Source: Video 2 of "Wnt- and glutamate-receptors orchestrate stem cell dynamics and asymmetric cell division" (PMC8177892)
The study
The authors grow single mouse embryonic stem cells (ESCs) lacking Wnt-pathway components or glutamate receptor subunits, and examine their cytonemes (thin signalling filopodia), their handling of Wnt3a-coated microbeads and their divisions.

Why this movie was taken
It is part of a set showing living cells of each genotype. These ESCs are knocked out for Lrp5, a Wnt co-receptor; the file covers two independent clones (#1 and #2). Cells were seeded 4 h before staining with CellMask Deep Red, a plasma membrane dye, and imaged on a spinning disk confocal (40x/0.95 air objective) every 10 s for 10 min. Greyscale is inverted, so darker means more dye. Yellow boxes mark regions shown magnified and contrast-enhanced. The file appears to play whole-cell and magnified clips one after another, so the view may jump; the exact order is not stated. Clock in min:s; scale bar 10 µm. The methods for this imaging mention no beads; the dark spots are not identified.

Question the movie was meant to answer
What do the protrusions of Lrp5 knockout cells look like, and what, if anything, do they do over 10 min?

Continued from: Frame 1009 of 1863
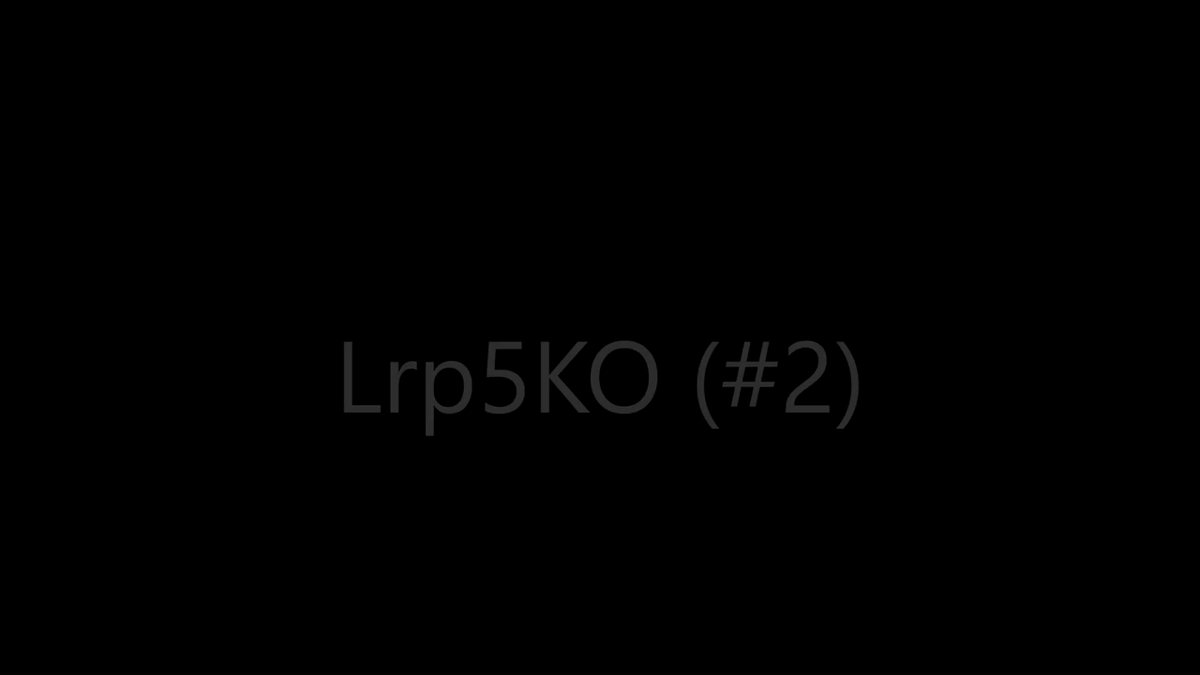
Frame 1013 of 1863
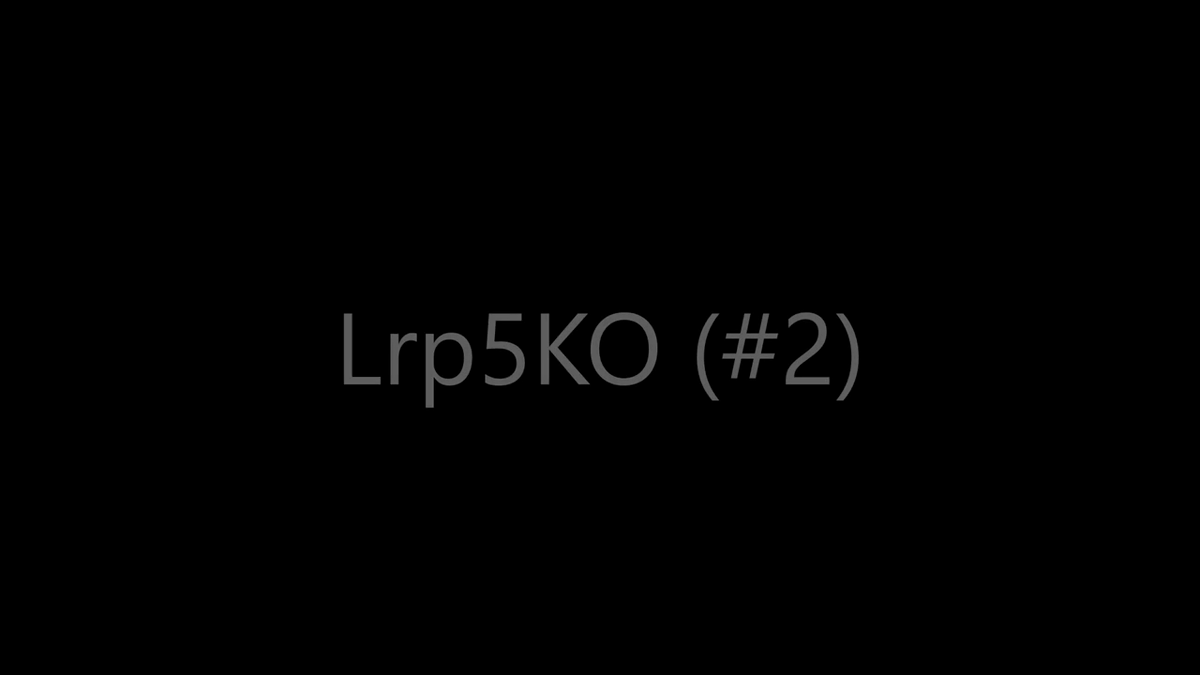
The second Lrp5 knockout clone has not appeared yet: only its title is on screen, so no cell time has passed and nothing new is learned about protrusions, endosomes or contacts. The evidence so far still comes from one cell, presumably of clone #1, which built and remodelled both thin processes and sheets without Lrp5.

When clone #2 appears, the useful test is whether its membrane also extends new processes, bends them and takes them back within minutes. If it does, actin-driven protrusion probably does not depend on Lrp5 in either line. If its edge stays quiet, the difference could be clonal or simply cell-to-cell variation, and one cell could not decide between them.

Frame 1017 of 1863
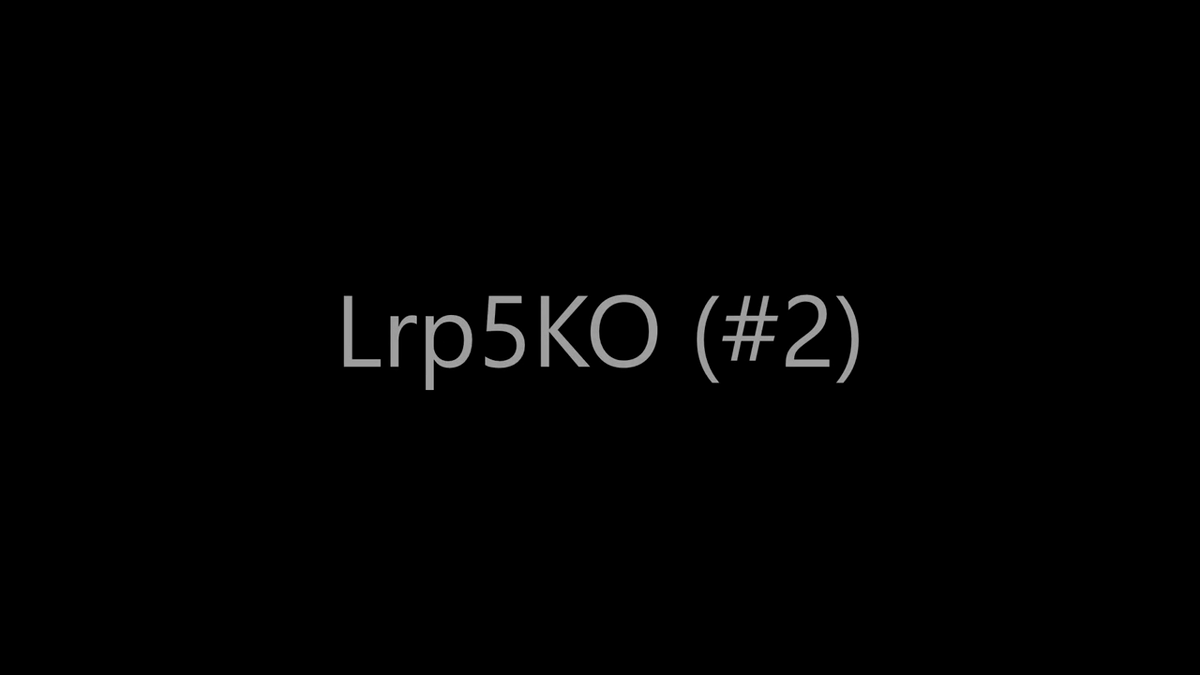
The second Lrp5 knockout clone is still not in view; its title is only fading in, so no cell time has passed and nothing can be added about its protrusions, endosomes or contacts. The conclusion that thin processes and sheets can form and remodel without Lrp5 therefore still rests on one cell, presumably of clone #1.

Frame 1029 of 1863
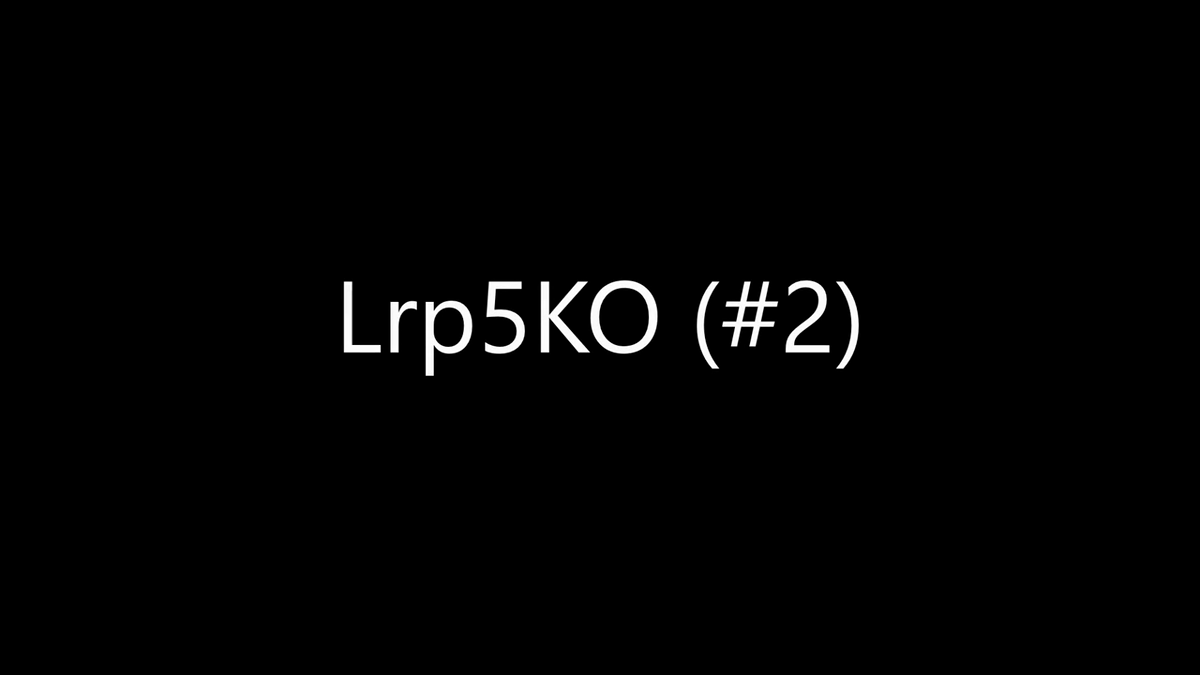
The second Lrp5 knockout clone has still not come into view; only its title is on screen, so no cell behaviour can be read from this interval and the first cell's findings stand unchanged. Whether a second line lacking Lrp5 also builds, bends and remodels thin processes therefore remains open.

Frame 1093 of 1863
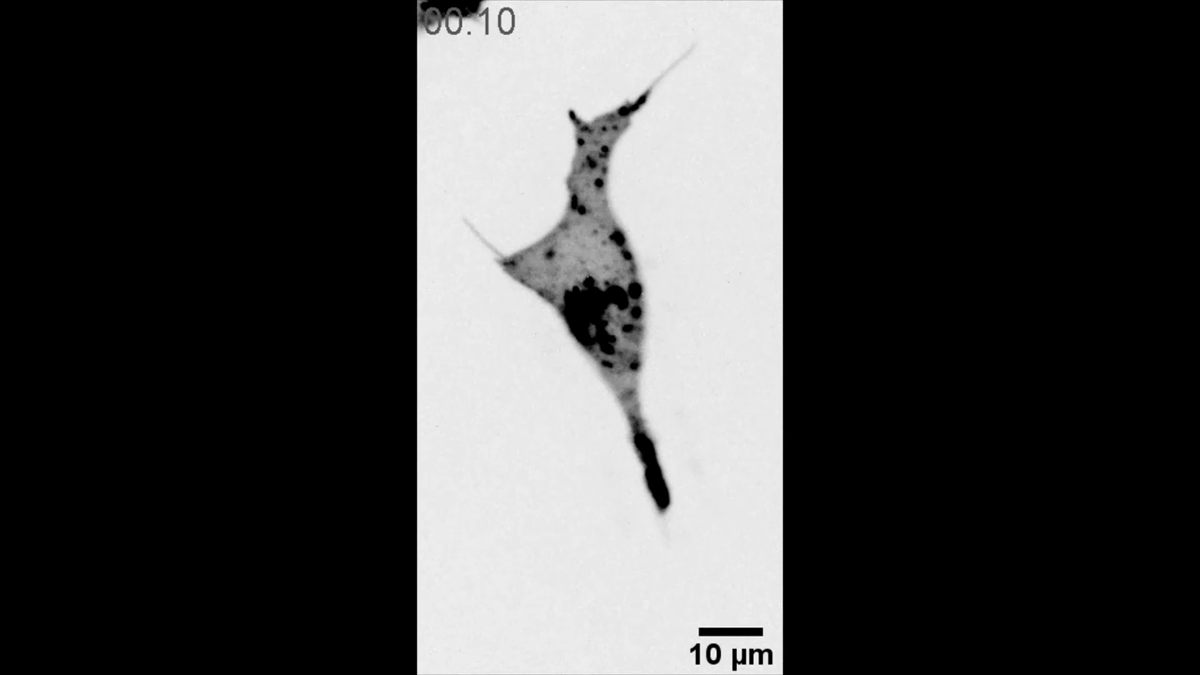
The second Lrp5 knockout clone also makes thin processes. At 0:10 its cell has straight or only slightly bent threads about 10 µm long from the upper arm and 9 µm from a pointed side corner, plus a fainter one of roughly 5 µm beyond the lower arm. Having them in both lines makes thin protrusions without Lrp5 less likely to be a clonal quirk, but whether these move is not yet known.

The cell edge curves inward between its corners, which suggests a contractile cortex pulling against adhesions there. Threads leaving such corners could be retraction fibres as easily as filopodia, so bending or growth will be the test. None touches anything visible.

A large CellMask-rich cluster recurs here, so it is not peculiar to the first cell. It looks built from many round bodies, with separate ones scattered into the upper arm, favouring endosomes. The saturated lower arm probably holds folded membrane or packed vesicles.

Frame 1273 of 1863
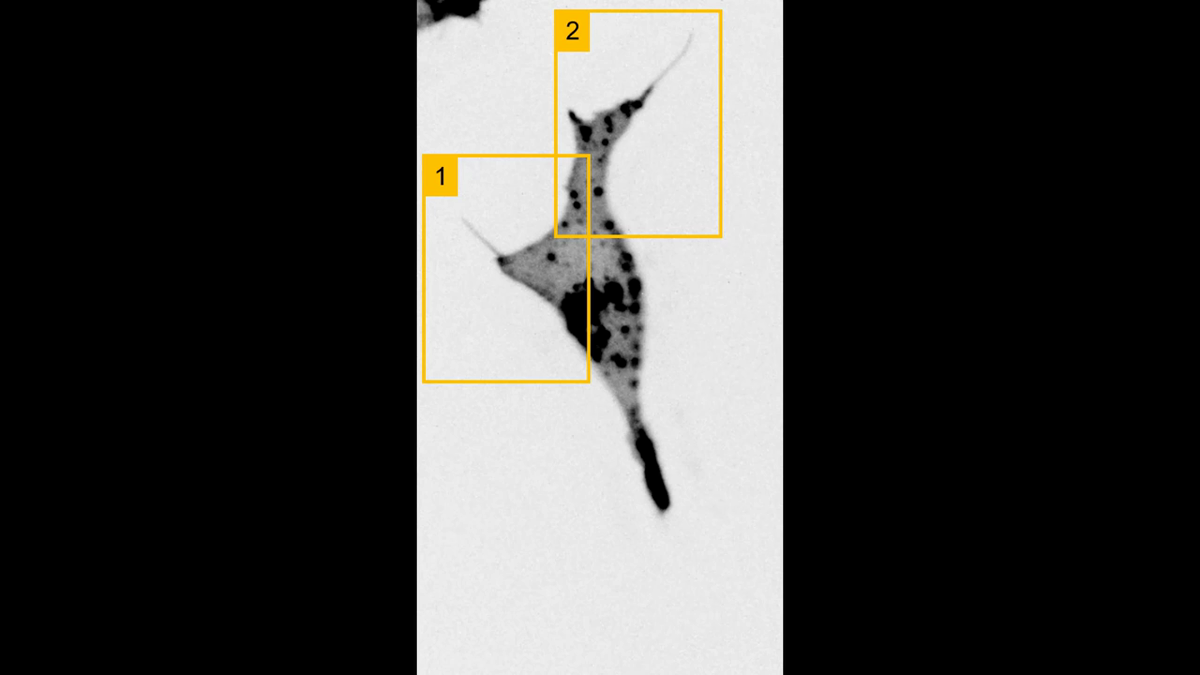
The second Lrp5 knockout clone passes the test: its thin processes are dynamic too. The clearest case is the lower arm. Its faint thread points off to one side at 0:50–1:10, stands about 9 µm long in line with the arm by 1:40, leans to the other side by 2:10 and is gone by 2:30, while the arm tip stays put. A swing through well over a right angle in about a minute is what a free, sweeping filopodium does and an anchored retraction fibre cannot.

At the side corner, the straight thread bends by 0:50, shortens to about 3 µm by 3:20 as the corner forms a small lobe, and is long again at a new angle by 4:30. A spiked fan forms from about 6:10 and by 7:40 one thread remains. Repeated switching between filopodial bundles and branched-actin sheets would explain this, as in the first cell. The upper arm's long prong pushes out 2–3 µm by 2:00, then draws back past its starting point, while its thread bends and weakens.

Puncta redistribute and the cluster's lobes rearrange, supporting mobile endosomes. The cytoplasm's CellMask signal falls by about a third over the 10 min, probably mostly bleaching, so fading of the faintest threads is partly loss of dye. No target is captured.

The current view has apparently returned to time zero, so the threads have not regrown.

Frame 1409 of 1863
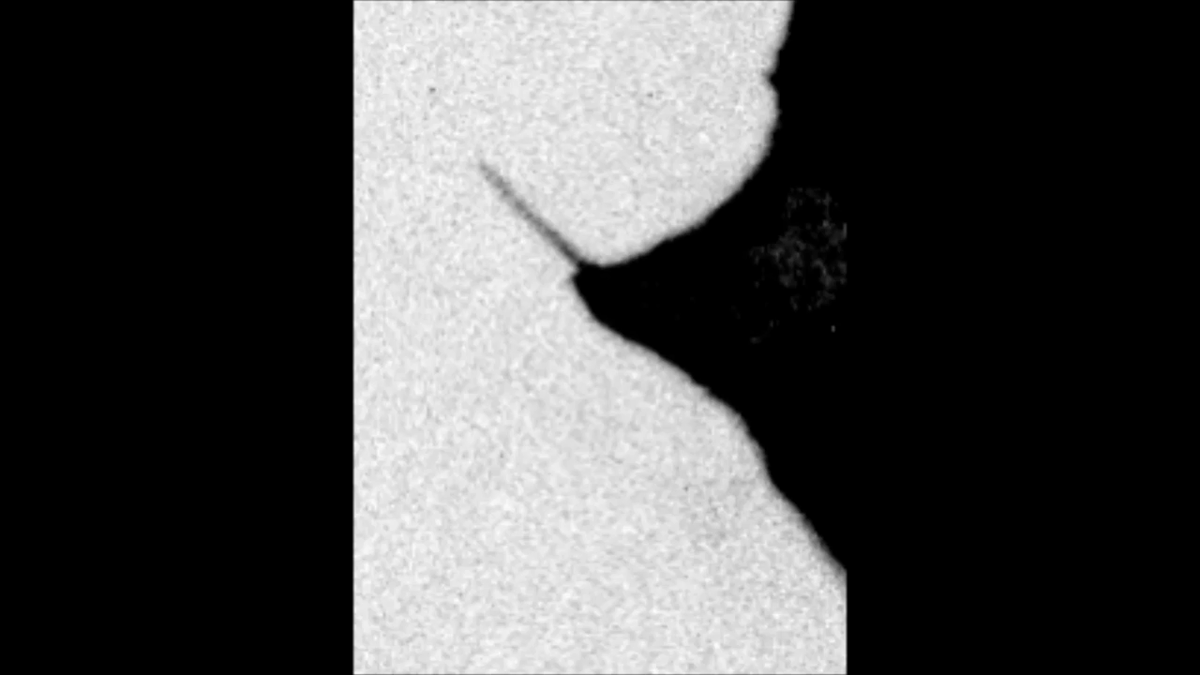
The second-clone cell has not visibly changed: the whole-cell view holds at its starting state, then the side corner is magnified with a matching outline, so little or no cell time has passed.

The corner carries a single straight, unbranched process about 8–9 µm long, rooted at one side of a blunt tip roughly 1 µm wide. Raised contrast reveals no second thread or sheet alongside it, so the lobe and spiked fan seen later are probably new actin assembly rather than unmasked structures. Only a tiny spike near the upper arm interrupts the otherwise smooth edge.

Its faint, even CellMask signal fits a tube thinner than the optical resolution. Straightness suits either a stiff actin bundle or a taut retraction fibre; the bending already seen by 1:40 favours the former. No target is visible beside it, and the saturated body hides endosomes here.

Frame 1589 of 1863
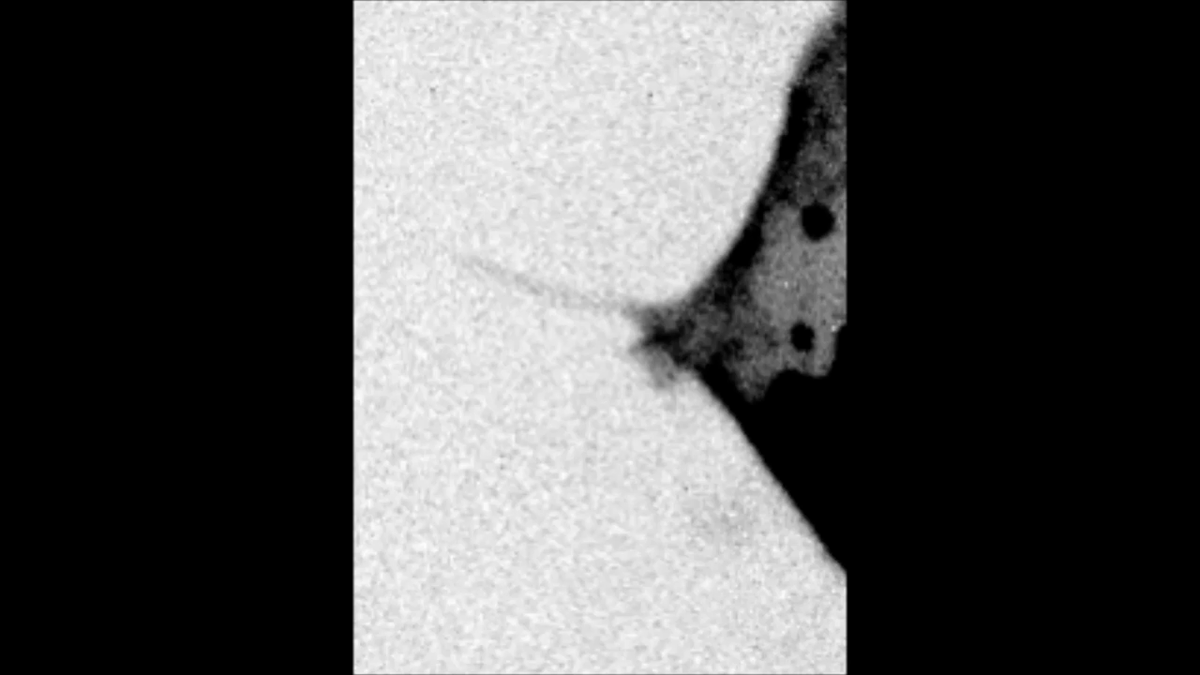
The magnified view replays the side-corner events of this Lrp5 knockout cell: it pulls back, spreads and reduces again to one thread. First the corner narrows into a stalk with a dark bead where its blunt tip had been, as if membrane stays briefly attached while the body recedes, and the thread kinks there. The thread then shortens to about 3 µm as a small lobe spreads around its base, and small spikes come and go on the neighbouring edge. It regrows to roughly 8 µm at a new angle, before a fan with three spikes pushes forward, then withdraws, leaving one faint, curved thread of about 11 µm beside a small ruffled tip. Lengthening at a fairly stable corner favours polymerisation over a retraction fibre, although focus contributes to apparent length.

Behind the corner, cytoplasm that was saturated becomes paler and shows round bodies about 2 µm across. One apparently shifts 4 µm toward the upper arm and a second appears by the end, supporting large, mobile endosomes. The whole cell dims by about a third over these 10 min, so the clearing is probably signal dropping below saturation through bleaching or thinning, rather than a vesicle mass dispersing. No target is contacted.

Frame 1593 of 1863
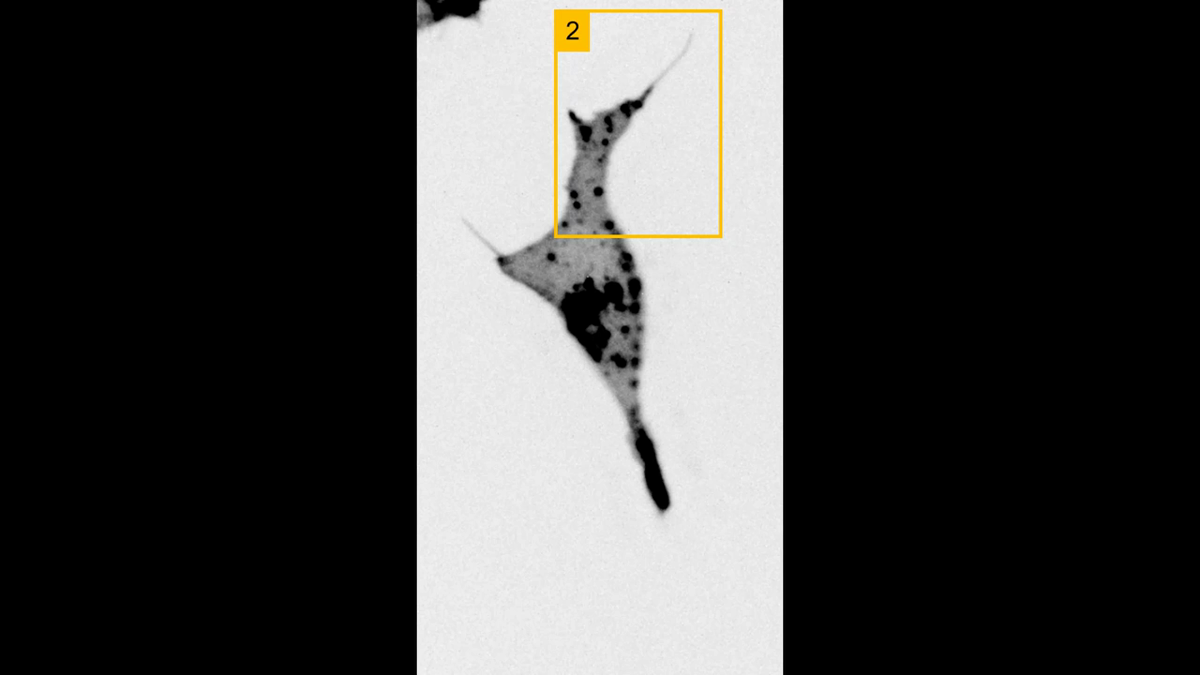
The second Lrp5 knockout cell has not regrown its side thread. The whole-cell view has returned to the starting state, now with the upper arm marked for magnification, so no cell time has passed.

This arm forks into two unlike prongs: a short, dense stub and a longer branch that tapers into a process about 10 µm long. The process runs straight from its base but bends slightly near its end. A free, bent tip leans toward a filopodium over a taut retraction fibre, though only movement will decide. Another cell lies at the field's edge, roughly 20 µm from the stub, but the process points away from it, giving no sign of targeting.

At this lower contrast the cytoplasm behind the side corner is already pale, with one round body, so that region held no dense vesicle mass at the start. This supports dye loss or thinning as the reason it later looked clearer.

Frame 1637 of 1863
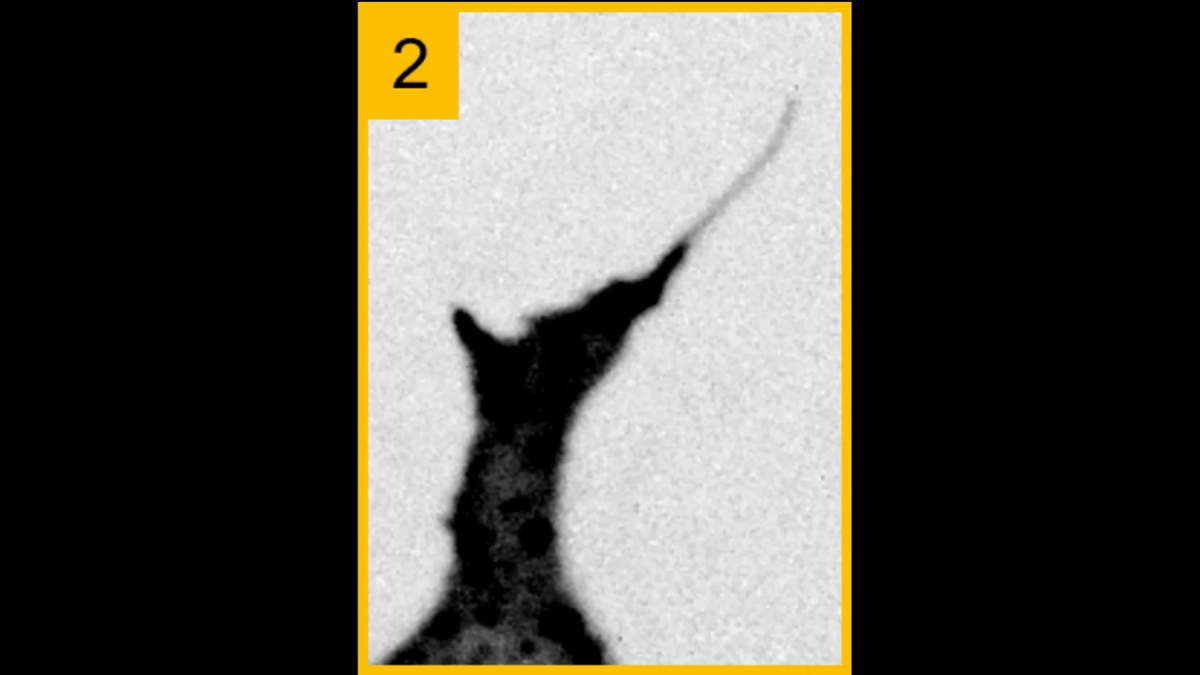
The second Lrp5 knockout cell has not visibly changed. The whole-cell view holds at its starting state, and the magnified upper arm matches it, so little or no cell time has passed.

The longer prong narrows to a dense cone, which gives off one unbranched process about 9–10 µm long. Its outer 2–3 µm curve away from the line of the rest, so the bend is real. A taut retraction fibre should be straight, so this leans toward a filopodium, but a slack fibre could also curve. The stub carries no thread even at raised contrast. A process appearing there later could be new actin assembly, the stub itself thinning as the arm retracts, or something now out of focus. The edge between the prongs is slightly uneven, and a spike under 1 µm sits on the arm's flank; either could be weak cortical protrusion.

The arm's endosome-like puncta now merge into a near-saturated mass only because of the contrast, so this is not vesicle accumulation. The process touches nothing visible.

